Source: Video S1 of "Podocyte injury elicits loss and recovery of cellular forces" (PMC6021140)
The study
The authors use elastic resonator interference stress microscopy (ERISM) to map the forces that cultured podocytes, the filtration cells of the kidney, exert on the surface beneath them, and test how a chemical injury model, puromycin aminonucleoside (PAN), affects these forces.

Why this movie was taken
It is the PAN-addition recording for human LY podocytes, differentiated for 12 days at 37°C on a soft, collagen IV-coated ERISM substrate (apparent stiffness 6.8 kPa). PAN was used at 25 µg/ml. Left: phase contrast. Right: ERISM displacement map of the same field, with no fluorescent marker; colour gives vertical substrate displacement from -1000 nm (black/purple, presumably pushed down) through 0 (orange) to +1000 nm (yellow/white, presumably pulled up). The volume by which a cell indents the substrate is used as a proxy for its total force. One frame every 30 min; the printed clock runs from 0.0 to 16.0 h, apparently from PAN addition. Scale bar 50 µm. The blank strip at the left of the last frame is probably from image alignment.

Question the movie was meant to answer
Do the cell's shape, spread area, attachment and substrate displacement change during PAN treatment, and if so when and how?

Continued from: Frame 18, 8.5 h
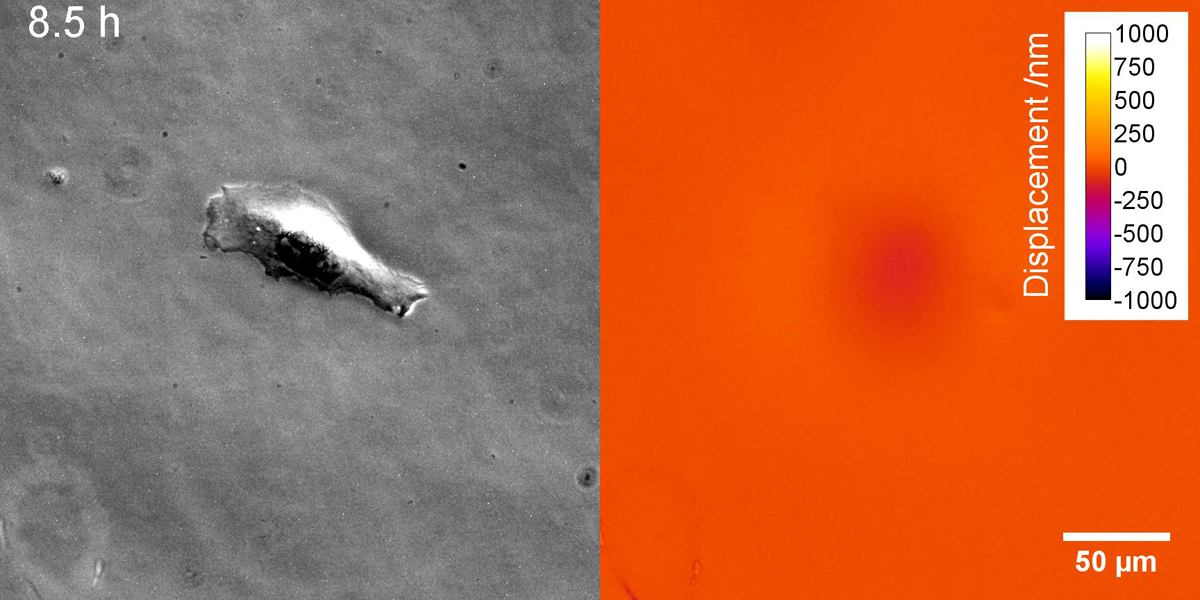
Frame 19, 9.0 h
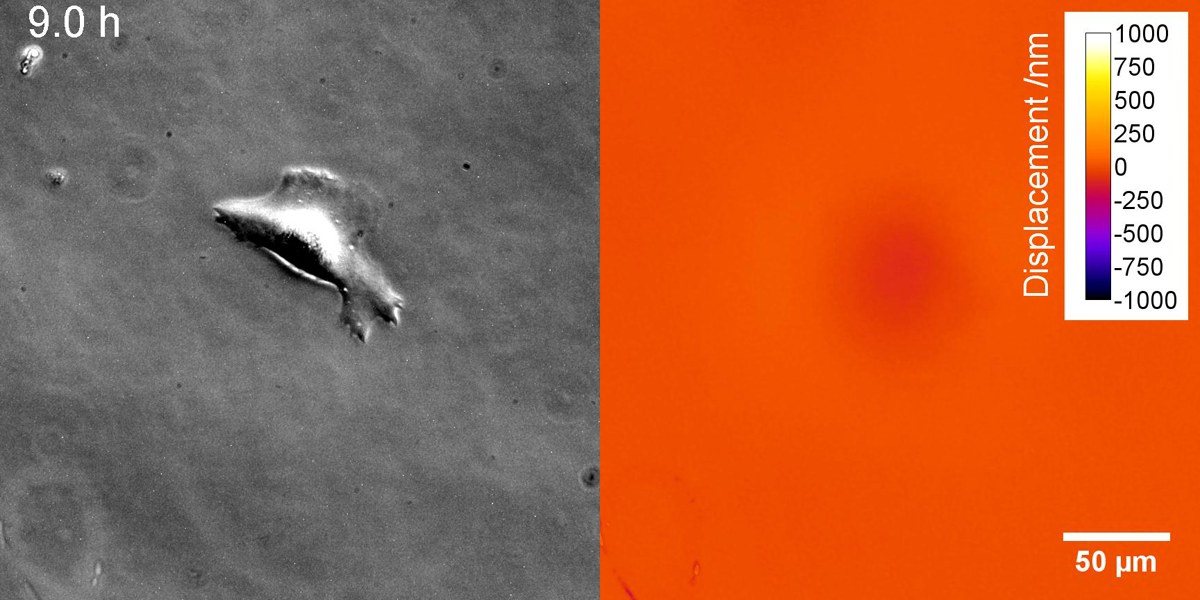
The podocyte shifts its protrusive activity from its ends to its flanks, while its measurable pull stays minimal. The broad, ruffled end collapses to a narrow tip. A thin lamella with a ruffled edge spreads up to about 20 µm over new gel on the upper flank. Such protrusion needs actin assembly, probably Arp2/3-driven, so the cell is alive and its actin is not globally disrupted by PAN.

At the opposite end, the leading fork withdraws about 10 µm, while a second spiked foot pushes out sideways. Between this foot and the narrow tip, the lower margin becomes smooth and thickened, probably a withdrawn, folded edge or a cortical actin cable.

No lift appears beneath the lamella or either foot, and the trace at the old tail anchor is now undetectable. The pit keeps fading slowly, to about 90 nm deep, and stays in place despite this remodelling, which strengthens the view that much of it is residual deformation. New contacts therefore hold the cell's shape without loading the gel measurably; low myosin tension or immature adhesions could explain this.

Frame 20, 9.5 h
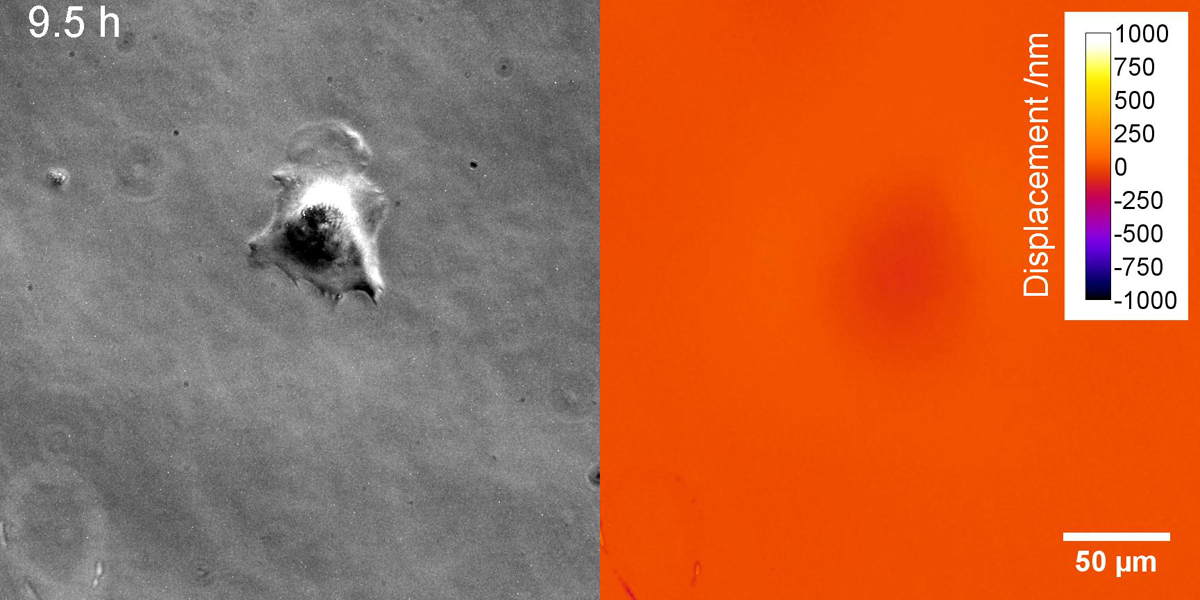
The podocyte turns its axis by roughly a right angle and polarises toward the flank where the thin lamella appeared. The lamella becomes a rounded fan with a ruffled edge, reaching about 20 µm beyond its earlier limit, so actin-driven protrusion is persisting. Both spindle ends draw in, including the two spiked feet, and the cell becomes a broad wedge about 85 µm from fan to rear. The thick body moves only about 10–15 µm, so the cell has mainly reset its front and rear.

The smooth lower ridge gives way to a scalloped margin with short spikes, probably retraction fibres or small contacts. Its concave arcs suggest some cortical tension between anchors, yet no lift appears there or beneath the fan.

The pit fades further, to about 80 nm deep, without following the new shape. This continues the steady decline since 8.0 h and supports delayed gel relaxation, perhaps with a further small loss of active pull. After 9.5 h in PAN, protrusion survives while measurable force does not recover.

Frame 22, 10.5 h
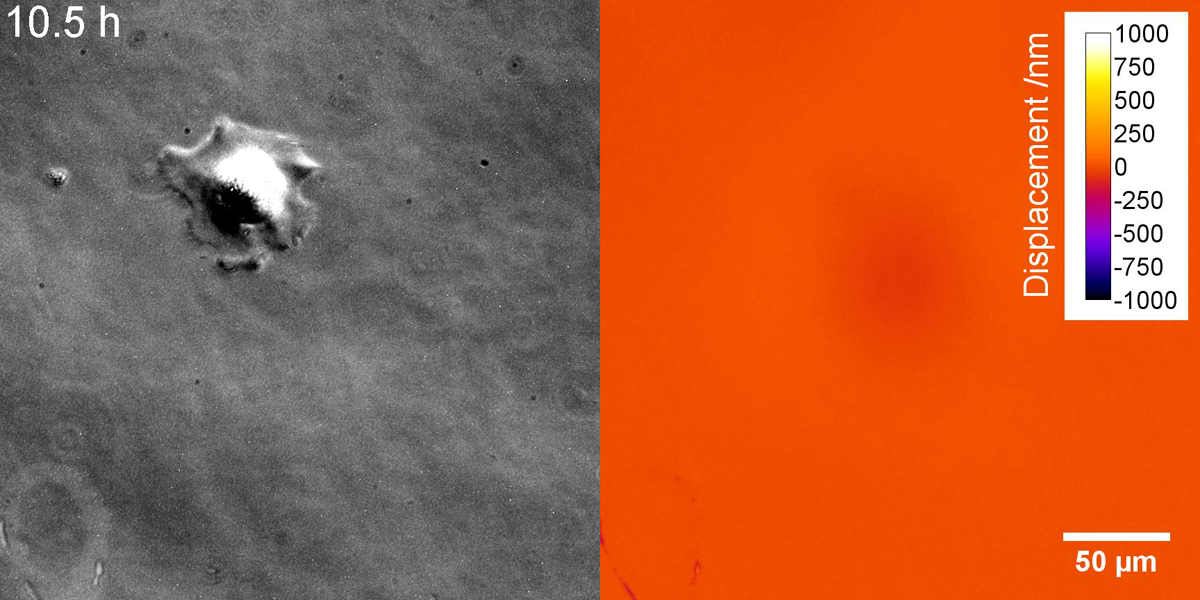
The podocyte now migrates rather than only repolarising, and does so with barely detectable load on the gel. The thick body first moves about 10–15 µm toward the former fan while the rear draws in and a broad lamella opens around most of the cell. It then turns sideways and travels another 30 µm or so, extending a new ridged front while the opposite flank withdraws into a jagged margin with a pointed tether. Spread extent stays near 75–80 µm, so actin protrusion and new adhesions are keeping pace with rear release.

The old pit, now about 60 nm deep and still fading slowly, stays put and lies mostly outside the cell. This is the strongest evidence so far that it is residual gel deformation. A faint extension of it, roughly 20 nm deep, lies beneath the displaced cell body, so a weak active pull has probably followed the cell, without a clear lift at its edge. Low myosin tension on short-lived adhesions could allow such fast, weak-traction movement.

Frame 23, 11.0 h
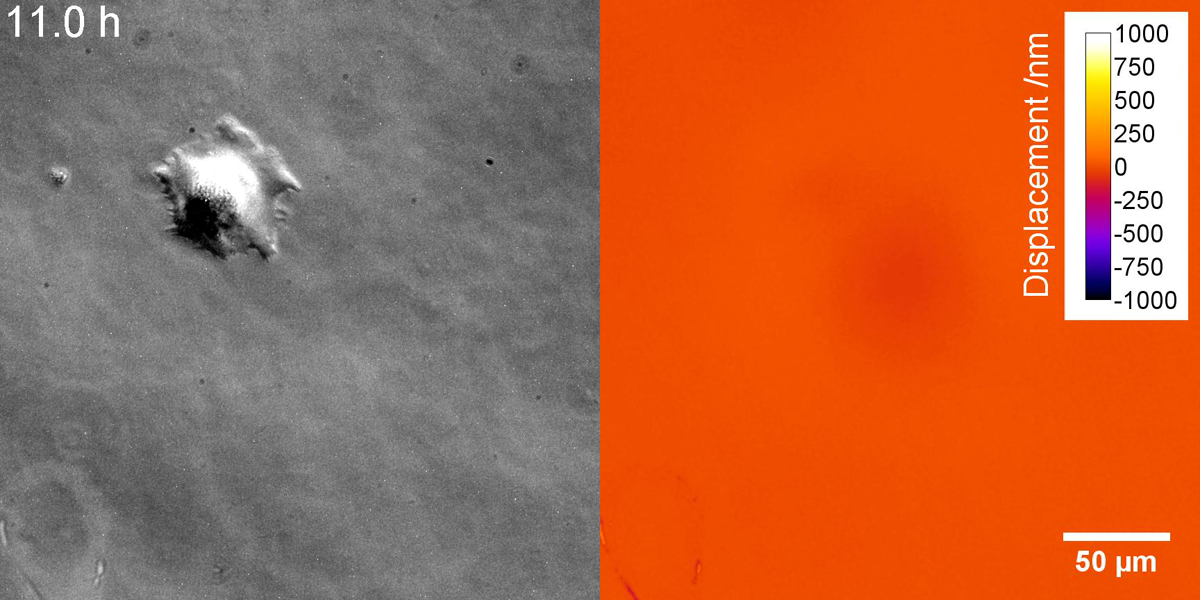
The podocyte draws itself together behind its new front and keeps a faint load on the gel beneath its body. The thick body moves about 15 µm in the direction set at 10.5 h, while the front edge gains only a few micrometres, so the body is catching up. The concave front ridge and the thin lower lamella have gone, and the pointed rear tether has shortened by about 10 µm. The cell is now more compact, with corners and many short spikes along its front and flanks, probably retraction fibres or small adhesions left as the margin withdrew.

A very shallow depression, about 20 nm deep, lies beneath the body and has moved with it, while the old pit stays behind and barely changes. That the dip travels with the cell makes the faint extension at 10.5 h more likely to be real, active loading. Modest actomyosin tension on newly formed adhesions could explain both it and the compaction, but no lifted rim appears, so grip remains far below its earlier strength.

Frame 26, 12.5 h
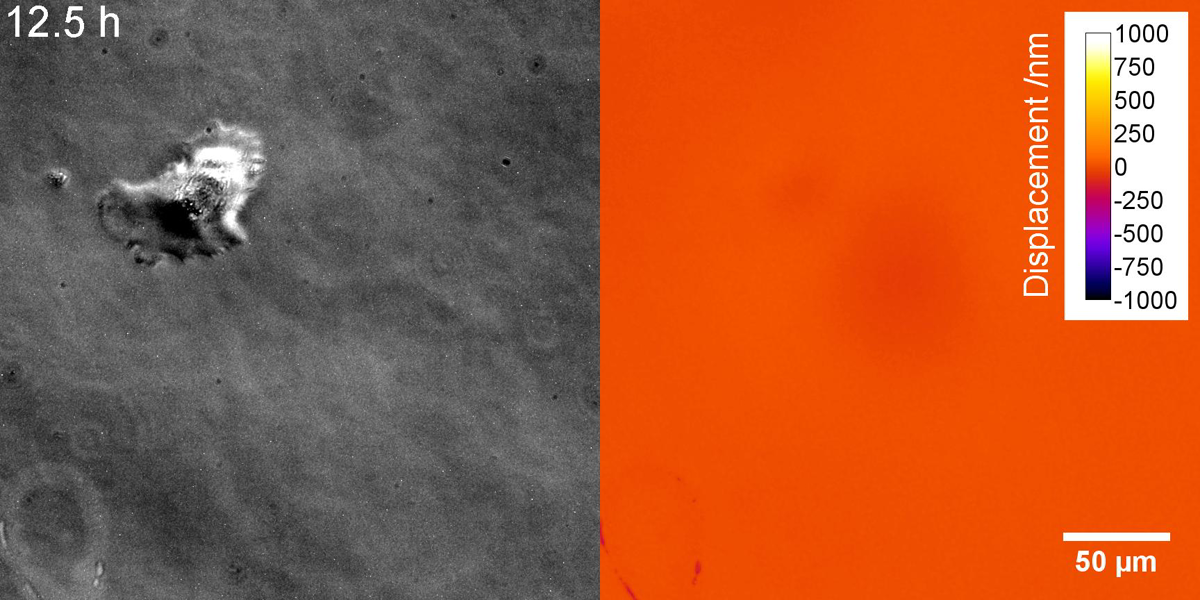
The podocyte stalls and probes one flank after another, while a weak pull stays beneath its body. By 11.5 h the body has gone about 17 µm further, and the upper margin is a taut, slightly concave edge between two pointed corners, roughly 70 µm apart. Such an edge suggests cortical or actin-cable tension between anchors. By 12.0 h the longer corner has withdrawn and a rounded lamella opens on the lower side; by 12.5 h this has partly drawn in and another reaches about 20 µm out sideways. Short-lived adhesions and competing actin fronts could explain this, so the cell changes shape with little further net travel.

The shallow depression follows the body at each step, supporting active loading, probably by modest actomyosin tension. It does not deepen or gain a lifted rim, even beneath the taut corners, so force is not recovering. The old pit stays put and keeps fading, as expected for relaxing gel. After 12.5 h in PAN, attachment and protrusion persist without strong traction.

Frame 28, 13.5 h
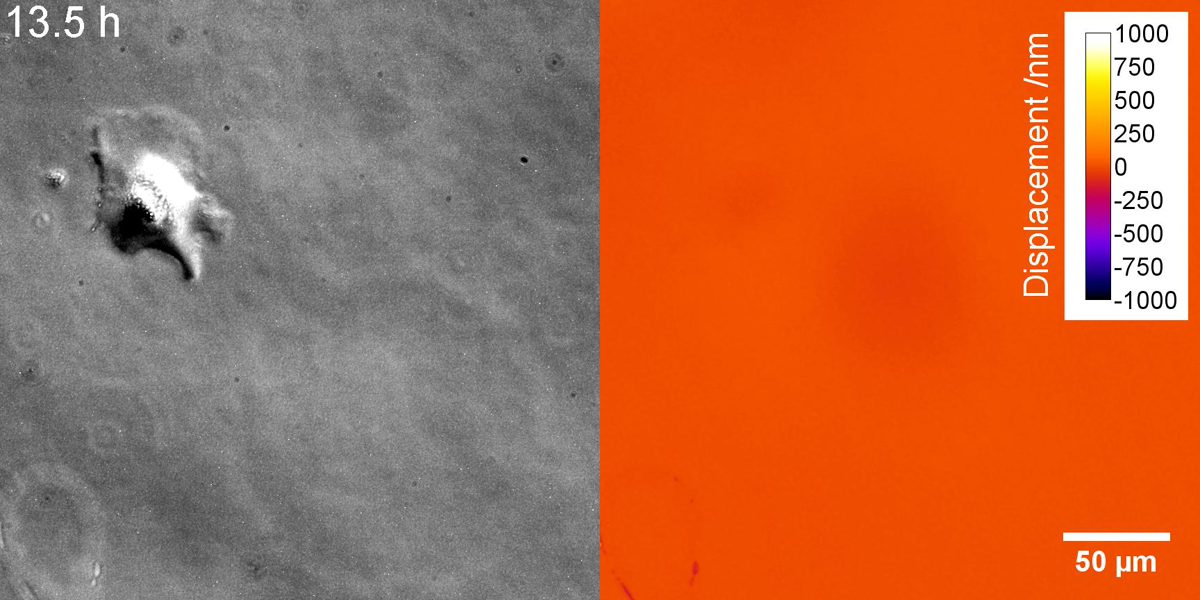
The podocyte breaks out of its stall and migrates again, while its already weak pull dips and then largely returns. By 13.0 h the ruffled margin opposite the sideways lobe from 12.5 h withdraws into a taut edge with pointed, spiked corners, a tapered spike forms on the lower side, and a thin, rounded lamella opens on the upper side. By 13.5 h this lamella fans out more widely and a tapering tail remains at the rear, beside a small ruffled lobe. The body zigzags to a net displacement of about 25–30 µm, so one competing actin front has apparently won for now, while the tail is probably held by a few late-releasing adhesions.

The shallow depression falls to about 10 nm at 13.0 h, then returns to nearly 20 nm beneath the displaced body at 13.5 h, close to its level at 12.5 h. It may weaken as adhesions turn over and recover as new ones form. No clear lift appears under the tail or lamella, so the tapered shape does not signal strong traction. The old pit remains in place. Motility still outlasts the loss of force.

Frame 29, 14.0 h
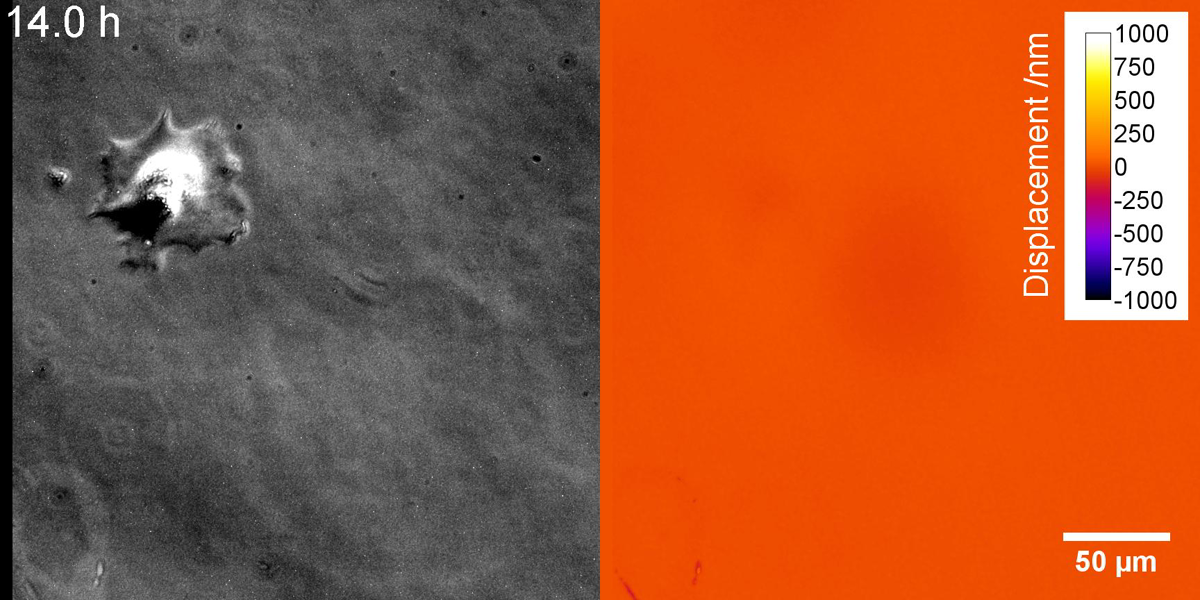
The podocyte loses the front–rear polarity it had just regained and spreads in several directions, without recovering traction. The upper fan's smooth edge has become concave arcs between pointed corners. One corner stays near the fan's old limit while the margin beside it has drawn in by roughly 10 µm. These arcs suggest that actin protrusion has stalled there and cortical or actin-cable tension is pulling between the few adhesions that hold.

Meanwhile the tapering tail has gone, and the small side lobe is now part of a broad lamella with a folded edge. A pointed process extends on the opposite flank and a small foot below. The body shifts only about 10 µm and overall extent stays near 75–80 µm, so the front that seemed to win at 13.5 h was short-lived.

The faint depression follows the body but has weakened to about 12 nm, and no clear lift appears beneath any corner. The scalloped shape therefore needs only weak tension. After 14 h in PAN, adhesion and actin remodelling continue largely uncoupled from measurable loading, while the old pit stays put.

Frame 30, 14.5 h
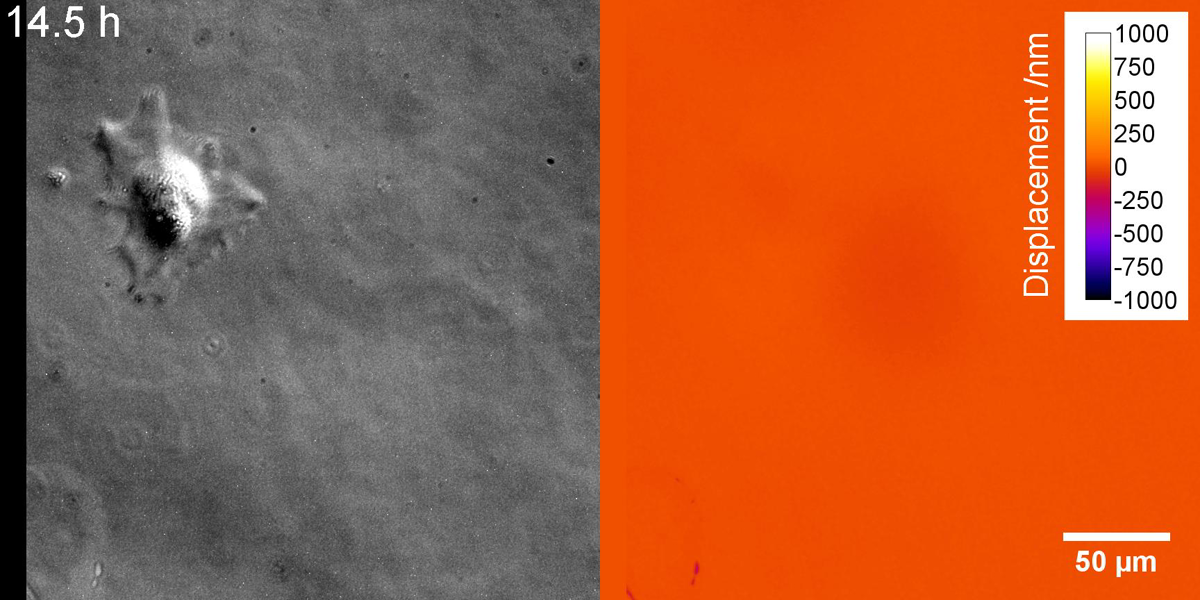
The podocyte becomes star-shaped, extending arms in several directions while the lamella between them thins or withdraws and measurable pull falls further, if it changes at all. The upper corner lengthens by about 12 µm into an arm with a blunt, ribbed tip, and the foot below advances roughly 15 µm, so these arms are actively protruding rather than being retraction fibres. The protrusion that seemed stalled at 14.0 h has therefore resumed at that corner. The broad, folded lamella is largely replaced by a pointed arm, and overall extent grows from about 75 to nearly 100 µm along one axis.

The body shifts only about 10 µm toward the foot and draws into a rounder, compact mound with a wrinkled surface, perhaps excess membrane. In other cells, blocking ROCK or myosin II gives similarly branched shapes, so low contractility could explain this one.

The depression beneath the body is now almost undetectable, with no lift at any arm tip, while the old pit stays put. Adhesion and protrusion still persist, but distributing the contacts does not restore force.

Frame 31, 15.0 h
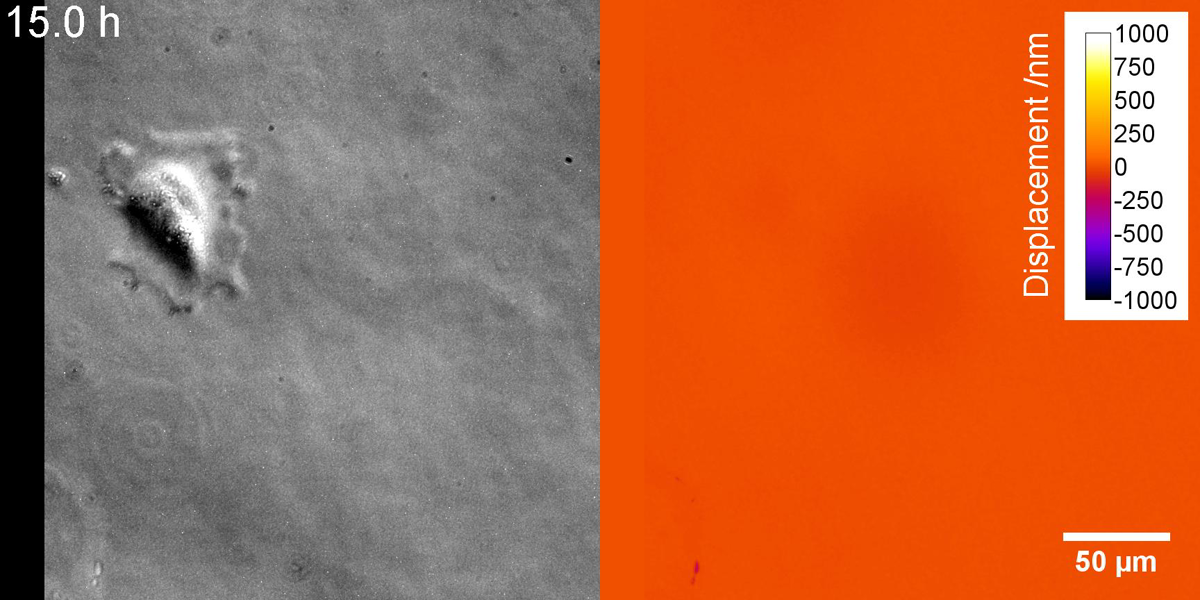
The podocyte abandons its star shape within half an hour and spreads as a broad, many-cornered sheet, still with almost no measurable pull. The long upper arm withdraws by about 20 µm and a straight margin now spans the gap beside it, while the sideways arm is absorbed into a scalloped edge. Thin lamella fills much of the space between the former arms and advances roughly 20 µm at the corner between the sideways arm and the foot. The arms were therefore short-lived, and low contractility did not lock the cell into a branched form. The concave bays between spiked corners suggest weak cortical tension between scattered adhesions.

The body moves only about 8 µm, and lengthens from a mound into a ridge with fewer wrinkles on top, perhaps because stored membrane feeds the spreading. Any depression beneath it is at the detection limit, with no lift at the corners, and the old pit stays put. Spreading and attachment thus persist after 15 h in PAN without recovery of traction.

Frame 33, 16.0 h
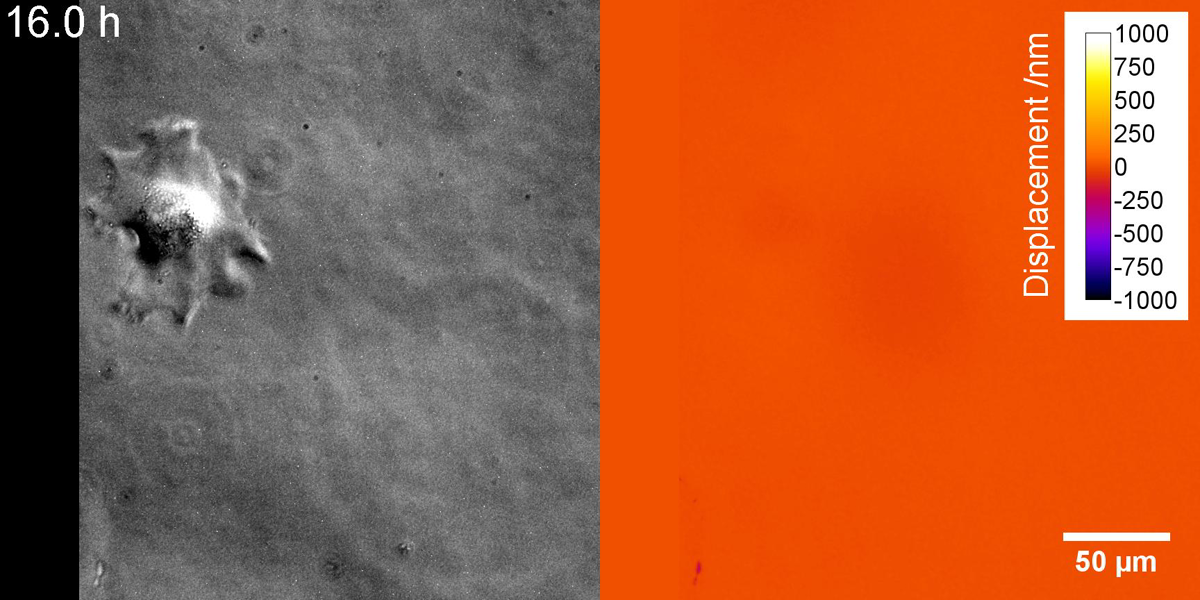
The podocyte returns from a broad sheet to a many-armed form, still without recovering traction. By 15.5 h the straight upper margin and the flank facing the old pit have drawn back, while an upper arm and a sideways corner extend by roughly 5–10 µm. By 16.0 h lamella reopens around the cell in separate lobes between concave bays, one with a folded edge, and overall extent reaches about 85 by 100 µm. The body barely moves but rounds again and regains its wrinkled surface, as it did in the earlier star. Repeated branching and filling suggest competing actin fronts on short-lived adhesions, probably under weak myosin tension.

The depression beneath the body is slightly clearer than at 15.0 h, about 10 nm, without clear lift at any arm. The old pit remains as a residue about 30 nm deep, perhaps from slow creep or permanent gel deformation.

Over the recording, force first fluctuates, peaks at about 5 h, collapses between about 6 and 7.5 h, and never recovers, while attachment, spreading and motility persist. PAN is a plausible cause, but this single cell without a control cannot prove it.

